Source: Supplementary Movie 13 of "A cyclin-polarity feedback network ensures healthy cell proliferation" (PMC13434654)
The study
The authors alter the membrane-lipid-binding sites of Bem1 and Cdc24, two activators of the polarity GTPase Cdc42, in budding yeast (bem1lip cdc24lip), and study polarity, the cell cycle and the G1 cyclin Cln2.

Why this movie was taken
It compares normal Cln2 with cln2-22A, in which 22 phosphorylation sites outside Cdk1 consensus sequences are changed to alanine. Cells were arrested in G1 with alpha-factor, auxin was added to degrade bem1-AID, and they were released for 70 min without methionine to switch on Cln2 from the MET25 promoter. They were then mounted with methionine (promoter off) and auxin, and filmed directly. Green: Cln2-sfGFP or its mutant form. Magenta: Pus1, marking the nucleoplasm (probably Pus1-mCherry). White: overlap. Fluorescence is shown over a transmitted-light image. Three panels, A to C; their genotypes are not labelled, but are probably BEM1 control with CLN2 (A), bem1lip cdc24lip with CLN2 (B) and bem1lip cdc24lip with cln2-22A (C). Clock in hours:minutes, 0:00 to 2:00, 13 frames. Scale bar probably 5 µm.

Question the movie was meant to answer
Where in the cell is the green cyclin signal, how does it change over time, and does it differ between panels?

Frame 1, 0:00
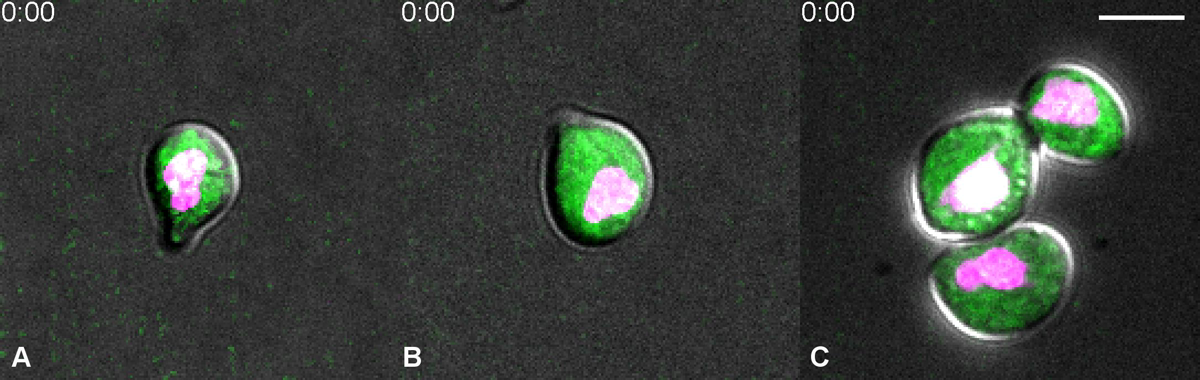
These budding yeast cells are near the G1/S transition, where the cyclin Cln2 activates Cdk1 to promote budding and DNA replication. In wild-type yeast, Cln2 moves between nucleus and cytoplasm and is short-lived: phosphorylation marks it for SCF-Grr1 ubiquitination and proteasomal destruction. Bem1 and the exchange factor Cdc24 build the Cdc42 polarity site partly by binding membrane lipids. With the MET25 promoter now shut off, later loss of Cln2-sfGFP should mainly report degradation, apart from residual mRNA, fluorophore maturation and bleaching. The movie therefore asks whether weakened polarity signalling alters Cln2 turnover or location, and whether the 22 non-Cdk1 sites matter.

All the cells are unbudded and already hold cyclin in both compartments. The cell in A keeps a narrow mating projection left from alpha-factor, and the one in B only a blunt tip. No nucleus excludes Cln2. One cell in C has roughly twice its cytoplasmic level in the nucleus; A's nucleus is patchy, with a very bright part, while B's and those of the other two C cells are at or modestly above their cytoplasm. They look more magenta-like only because Pus1 is displayed at saturation, so Pus1-dominated does not mean cyclin-free. C's lowest cell, the dimmest in cyclin, already has a bilobed nucleus. Nuclear Cln2 thus varies even within C, and a genotype difference cannot yet be claimed.

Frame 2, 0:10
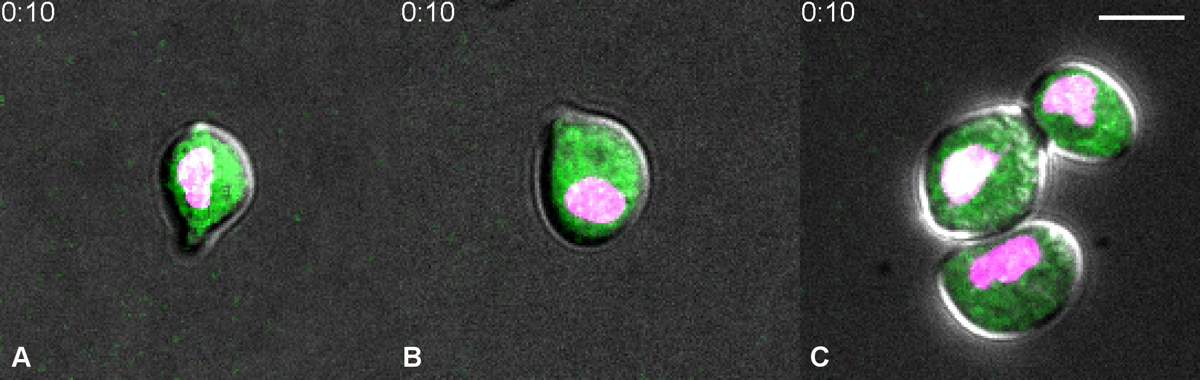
The cell in A is just starting to bud: a small bright tip filled with Cln2 now breaks the outline opposite the old mating projection, where Cdc42 has presumably set up a new polarity site. Its cytoplasmic Cln2 has also risen, by roughly 40%. With the promoter off, lingering mRNA and maturing sfGFP probably still outpace degradation there. Cln2 in cycling yeast has a half-life of about 10 minutes (PMC5221467), so persistence in every cell also points to residual supply. In B and C, which show no bud, cytoplasmic Cln2 has already slipped by about 10 to 25%, a small first loss that bleaching could share.

The nuclear differences hold: the same cell in C keeps intense Cln2–Pus1 overlap, about twice its cytoplasm, so this is a lasting cell-to-cell difference rather than a momentary fluctuation. Nuclei change outline and position within the cells, and the smallest C cell's nucleus now puts out a short Pus1-positive lobe. The pale granules in C's strongly nuclear cell are visible in transmitted light, so they are probably refractile granules or organelles rather than Cln2 aggregates.

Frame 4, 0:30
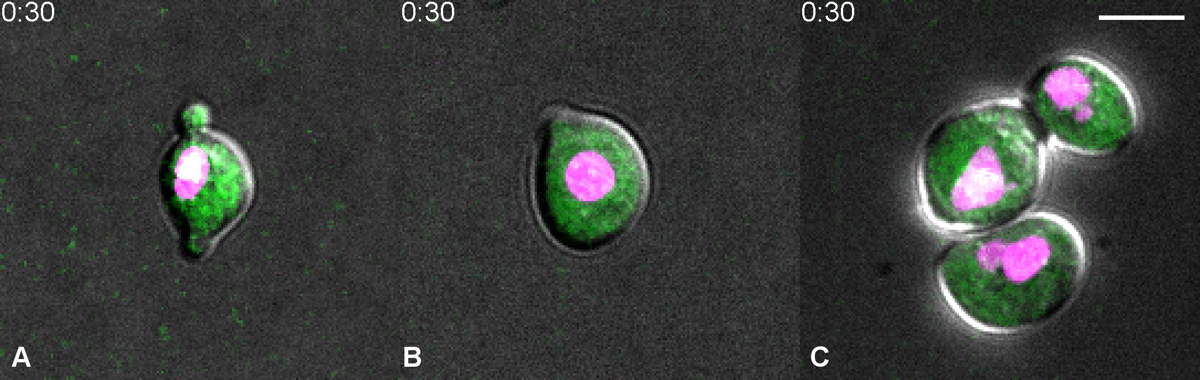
The cell in A is now building a bud: secretion and wall growth are directed to the new polarity site opposite the old mating projection. The bud protrudes clearly by 0:20, is larger by 0:30, and holds Cln2 at about the mother's level, probably by exchange through the open neck. A's cyclin stays high in cytoplasm and in part of the nucleus, so bud emergence has not cleared it.

B remains unbudded but swells, its outline area up about 13% since 0:00, so it is adding surface without a focused site. Its Cln2 falls in both compartments together, to a little over half the starting level. The nucleus looks almost purely Pus1 because that marker is saturated, yet cyclin there is still at least equal to the cytoplasm, so it has not been emptied. That fits degradation outpacing residual synthesis, though bleaching could contribute. No cell in C buds either. All three lose about a third of their cytoplasmic cyclin, and the strongly nuclear cell loses nuclear and cytoplasmic signal nearly in step, which favours turnover over net nuclear export. B's slightly greater loss hints that cln2-22A may be more stable, but cells are few. The smallest C cell's nuclear lobe now looks like a small separate Pus1-positive body, perhaps still joined by a thin neck.

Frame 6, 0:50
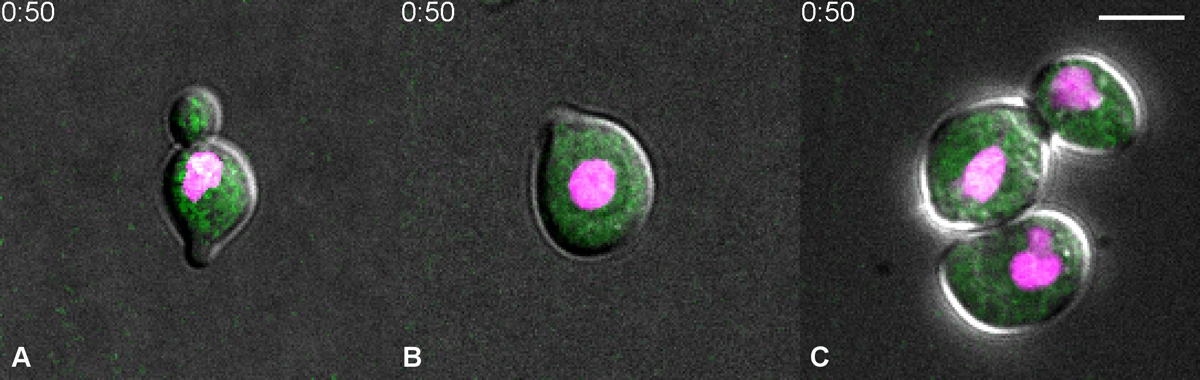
The budded cell in A is now growing its bud while losing Cln2. Secretion keeps enlarging the bud through 0:40 and 0:50, yet its Cln2 fades along with the mother's, so degradation and dilution now probably exceed residual supply. Nuclear Cln2–Pus1 overlap also shrinks to patches, and by 0:50 the nucleus lies closer to the neck. In budding yeast, cytoplasmic microtubules position the nucleus there before mitosis, but a single step like this could also be ordinary nuclear movement.

B still has no bud but keeps enlarging all round, its outline area now about 16% above the start, so growth continues without a productive polarity site. Its cytoplasmic Cln2 is down to roughly a third of the starting level, and its nucleus still holds at least as much as the cytoplasm. C's cells are also unbudded. Their cytoplasmic cyclin has fallen to about two-fifths, close to B, so the earlier hint that cln2-22A is more stable is weakened. The strongly nuclear C cell dims in both compartments and stays more nuclear than cytoplasmic. Bleaching has not been excluded. The lowest C nucleus keeps a dimmer Pus1-positive side lobe, while the small Pus1 body in the smallest C cell remains at 0:40 but is no longer distinct by 0:50, having rejoined the nucleus or moved out of view.

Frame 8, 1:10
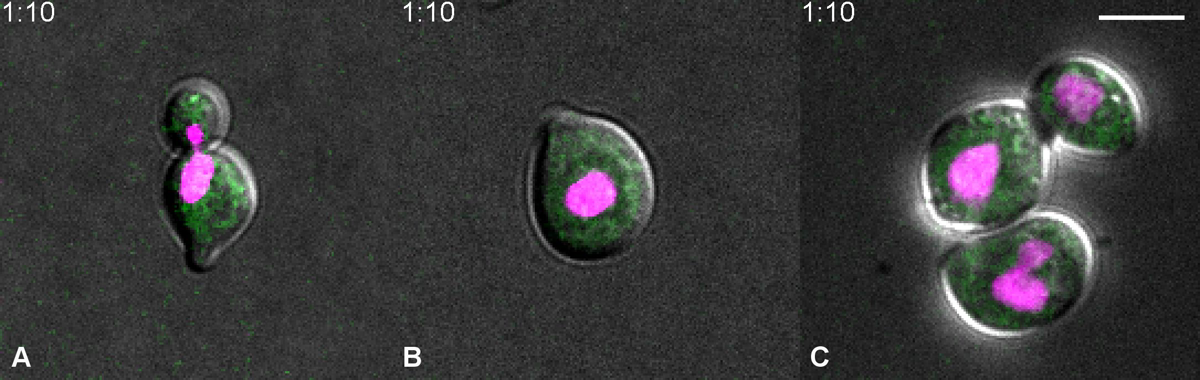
The cell in A is now moving its nucleus into the bud. At 1:00 the nucleus lies lobed beside the neck, and by 1:10 a small Pus1-positive part sits in the bud with the main mass stretched toward it. This supports the pre-mitotic positioning suggested at 0:50. In other yeast work, dynein pulls the nucleus into the neck and the anaphase spindle then elongates it, but without a spindle or chromosome marker a brief pre-anaphase excursion is equally possible. The bud keeps growing, and A's nuclear Cln2 falls to about the cytoplasmic level, so visible overlap goes while patchy cytoplasmic Cln2 persists in mother and bud.

B and all of C's cells remain unbudded, so no new polarity site has become productive; B instead has gained nearly a quarter in outline area. Their already dim cytoplasmic cyclin loses a further third or more, and in B the nucleus does not run ahead of the cytoplasm. The formerly strongly nuclear C cell loses most of its visible overlap, yet its nuclear cyclin is still nearly twice the cytoplasmic level. Compartments dimming together report turnover, with bleaching possible, rather than export, so they say little about whether the 22 sites govern transport. C's lobed nucleus turns while keeping its dimmer lobe, favouring a stable nuclear extension.

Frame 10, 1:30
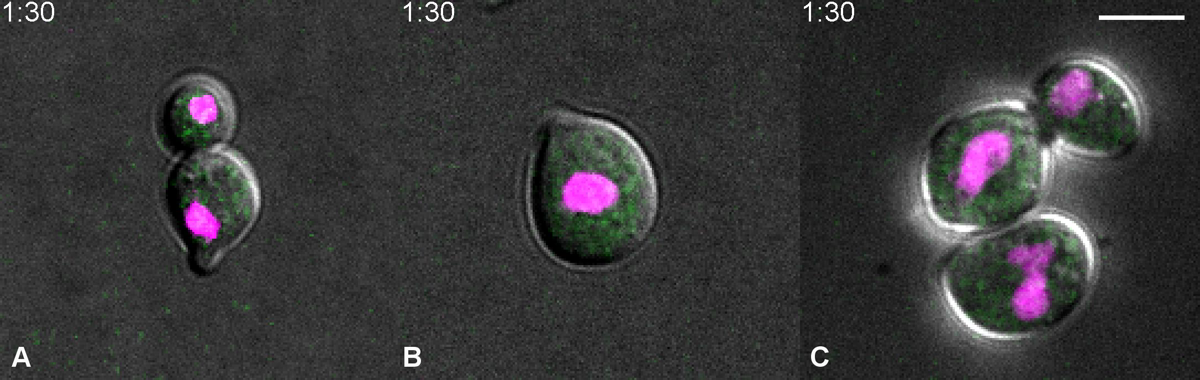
The cell in A has divided its nucleus between mother and bud. The stretched nucleus at 1:10 resolves by 1:20 into two Pus1-positive masses, which move farther apart by 1:30, one deep in the bud and the other near the old mating projection. This favours anaphase over the brief excursion I left open at 1:10. Yeast divides within an intact nuclear envelope, so Pus1 can stay nuclear while the elongating spindle probably pushes the masses apart; a thin, unseen bridge could still join them. Roughly an hour from bud emergence to nuclear division suggests a fairly normal cycle, although cytokinesis cannot be judged.

A's Cln2 fades to sparse cytoplasmic patches, mostly by 1:20, fitting continued turnover without new transcription. B and C remain unbudded, and none shows clear nuclear division; B keeps swelling, its outline now about a third larger in area than at the start. C's nuclei change shape, but the bilobed one keeps its connection. Cytoplasmic cyclin in B and C is now dim but still falling. Between 0:10 and 1:20 its apparent half-time was about 30 minutes in B and 25 to 40 in C's cells, and about 25 in A, where growth also dilutes it. C's loss is therefore not clearly slower, and no stabilisation can be assigned to the 22 sites.

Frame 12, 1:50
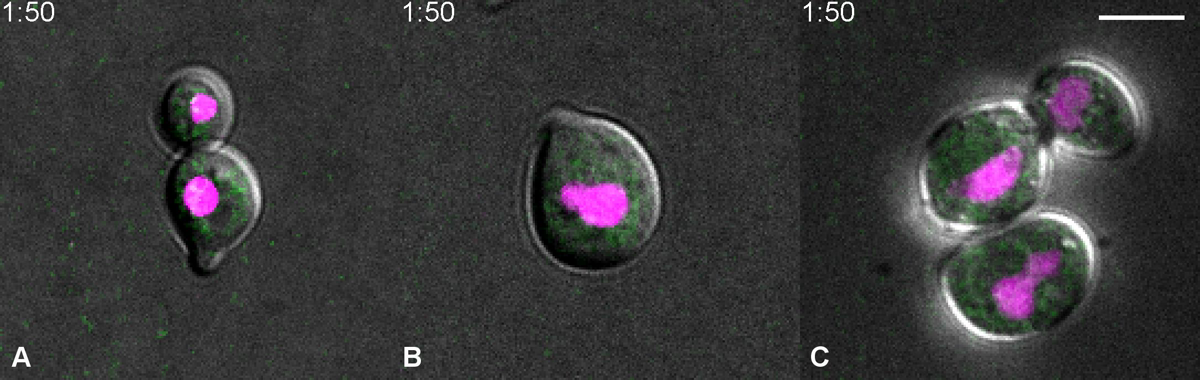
The cell in A has probably finished anaphase and is leaving mitosis. Its mother nucleus moves back from the old mating projection toward the cell centre by 1:40 and is compact and round by 1:50, while the daughter nucleus stays in the bud. That fits release of spindle tension, since in yeast the spindle disassembles at mitotic exit, although cytokinesis still cannot be judged. Its Cln2 shows no lasting recovery, only sparse cytoplasmic patches.

B and C remain unbudded, but their nuclei keep deforming. B's rounds up at 1:40, then extends a Pus1-positive lobe by 1:50, so lobing is not special to cln2-22A. C's bilobed nucleus stays joined. In other work, yeast unable to bud can continue the nuclear cycle, often delayed by the morphogenesis checkpoint; an attempted spindle elongation is therefore possible, as is simple envelope expansion. Cytoplasmic cyclin barely changes in either panel, leaving no clear difference attributable to the 22 sites.

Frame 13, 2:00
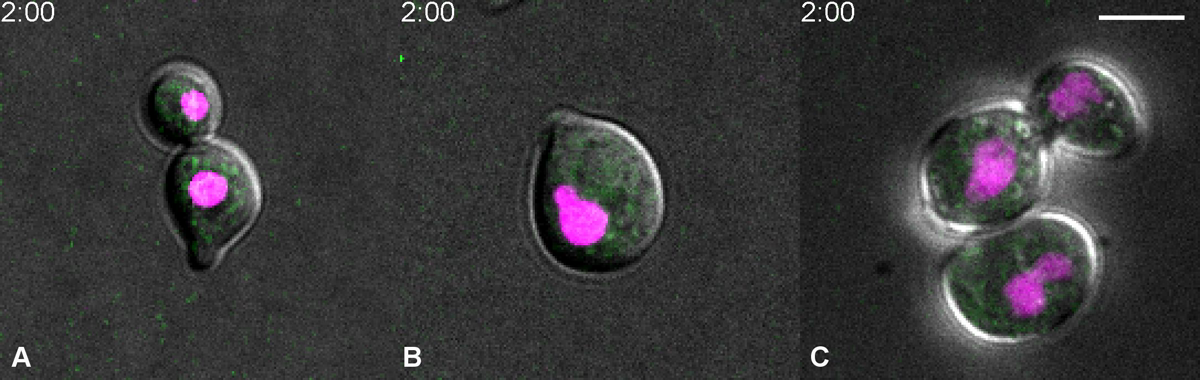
The nucleus in B is swinging round inside an unbudded cell. Its lobe stays near the same side cortex while the main Pus1-positive mass pivots away from the blunt tip. Cytoplasmic microtubules pulling on a spindle pole body could do this, but neither is labelled. The lobe does not lengthen or separate, which weakens, without excluding, the attempted spindle elongation I suggested at 1:50. C's middle nucleus becomes more compact, and the bilobed one stays joined, so no nuclear division is evident in B or C. B has nonetheless gained about 40% in outline area since 0:00 without a bud: it has kept growing but spread the new surface around itself, as expected when Cdc42 cannot hold one site.

In A, both nuclei remain compact and the bud stays attached, so the cell probably completed mitosis, with cytokinesis unresolved. Cln2 is now faint everywhere and no longer gives obvious nuclear overlap. Over two hours, normal Cln2 and cln2-22A both fade in nucleus and cytoplasm roughly together, consistent with turnover plus possible bleaching. The clearest contrast is budding in A against unbudded growth in B; these few cells show no convincing effect of the 22 sites on cyclin loss.

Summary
Cln2 activates Cdk1 at G1/S, while Bem1 and Cdc24 help Cdc42 mark the bud site. With the MET25 promoter off, the movie follows loss of pre-made cyclin as cells try to bud. At 0:00 every cell is unbudded, with Cln2 in cytoplasm and nucleus. The cell in A starts a bud opposite its old mating projection at 0:10, and the bud fills with Cln2 by 0:20 to 0:30. Its nucleus enters the neck by 1:10, two nuclear masses separate by 1:20 to 1:30, and both are compact by 2:00, so it probably finished mitosis; cytokinesis is unresolved. The cells in B and C never bud. B instead swells, gaining about 40% in outline area, so it grows without a productive polarity site, and nuclei in both panels reshape. Cln2 fades in nucleus and cytoplasm roughly together, after an early rise in A. The cytoplasmic half-time of about 25 to 40 minutes exceeds the roughly 10 minutes reported for Cln2 (PMC5221467), so residual synthesis, sfGFP maturation or slower turnover of the tagged cyclin probably contributes. Degradation probably drives the loss, with dilution by growth in A and B and bleaching possible throughout.

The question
The movie answers partly. Cyclin occupies cytoplasm and nucleus in every panel, without an obvious cortical cap. The nucleus is not emptied first in B or C: B's seems to lose overlap by 0:30 only because Pus1 is saturated, while its cyclin stays at or above the cytoplasmic level until about 1:40. By 2:00 only faint signal remains everywhere. Cytoplasmic loss is similar in B (about 30 minutes) and C (25 to 40), so greater cln2-22A stability is not supported. From 0:10 to 0:40 all three C cells have a higher nuclear-to-cytoplasmic ratio (about 1.5 to 2.9) than B (about 1.0 to 1.4), a hint that cln2-22A is more nuclear, but B later rises to a similar value. With one cell each in A and B, three in C, inferred genotypes, unequal starting levels and display saturation, this stays a hint. Budding in A against unbudded growth in B is the clearest contrast.

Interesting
First, nuclei in B and C become lobed without completing division (one C cell from 0:00, B at 1:50 to 2:00), and the smallest C cell carries a small, apparently separate Pus1 body at 0:20 to 0:40. This could be envelope expansion during a mitotic delay, in which nuclei of arrested yeast can become bilobed around the vacuole (PMC9375157), or a stalled spindle. The shape is clear, the cause is not. Imaging tubulin, a vacuole marker and a histone, with and without Swe1, would test this.

Second, C's cells differ sharply in nuclear cyclin at 0:00. This could reflect cell-cycle position, expression level or Cln2 import and export. I am fairly sure of the difference, though not its cause. Whi5 localisation plus three-dimensional nuclear-to-cytoplasmic ratios in many cells would help, ideally with import-deficient Cln2.

Third, Pus1 dims in all three C cells by 2:00. A and B stay at display saturation, so a similar loss there could be hidden. Pus1 could be diluted or turned over, or bleaching may affect C, which would inflate apparent cln2-22A loss. My confidence in the dimming is high, in its cause low. A stable sfGFP control and cycloheximide-chase blots would separate these.

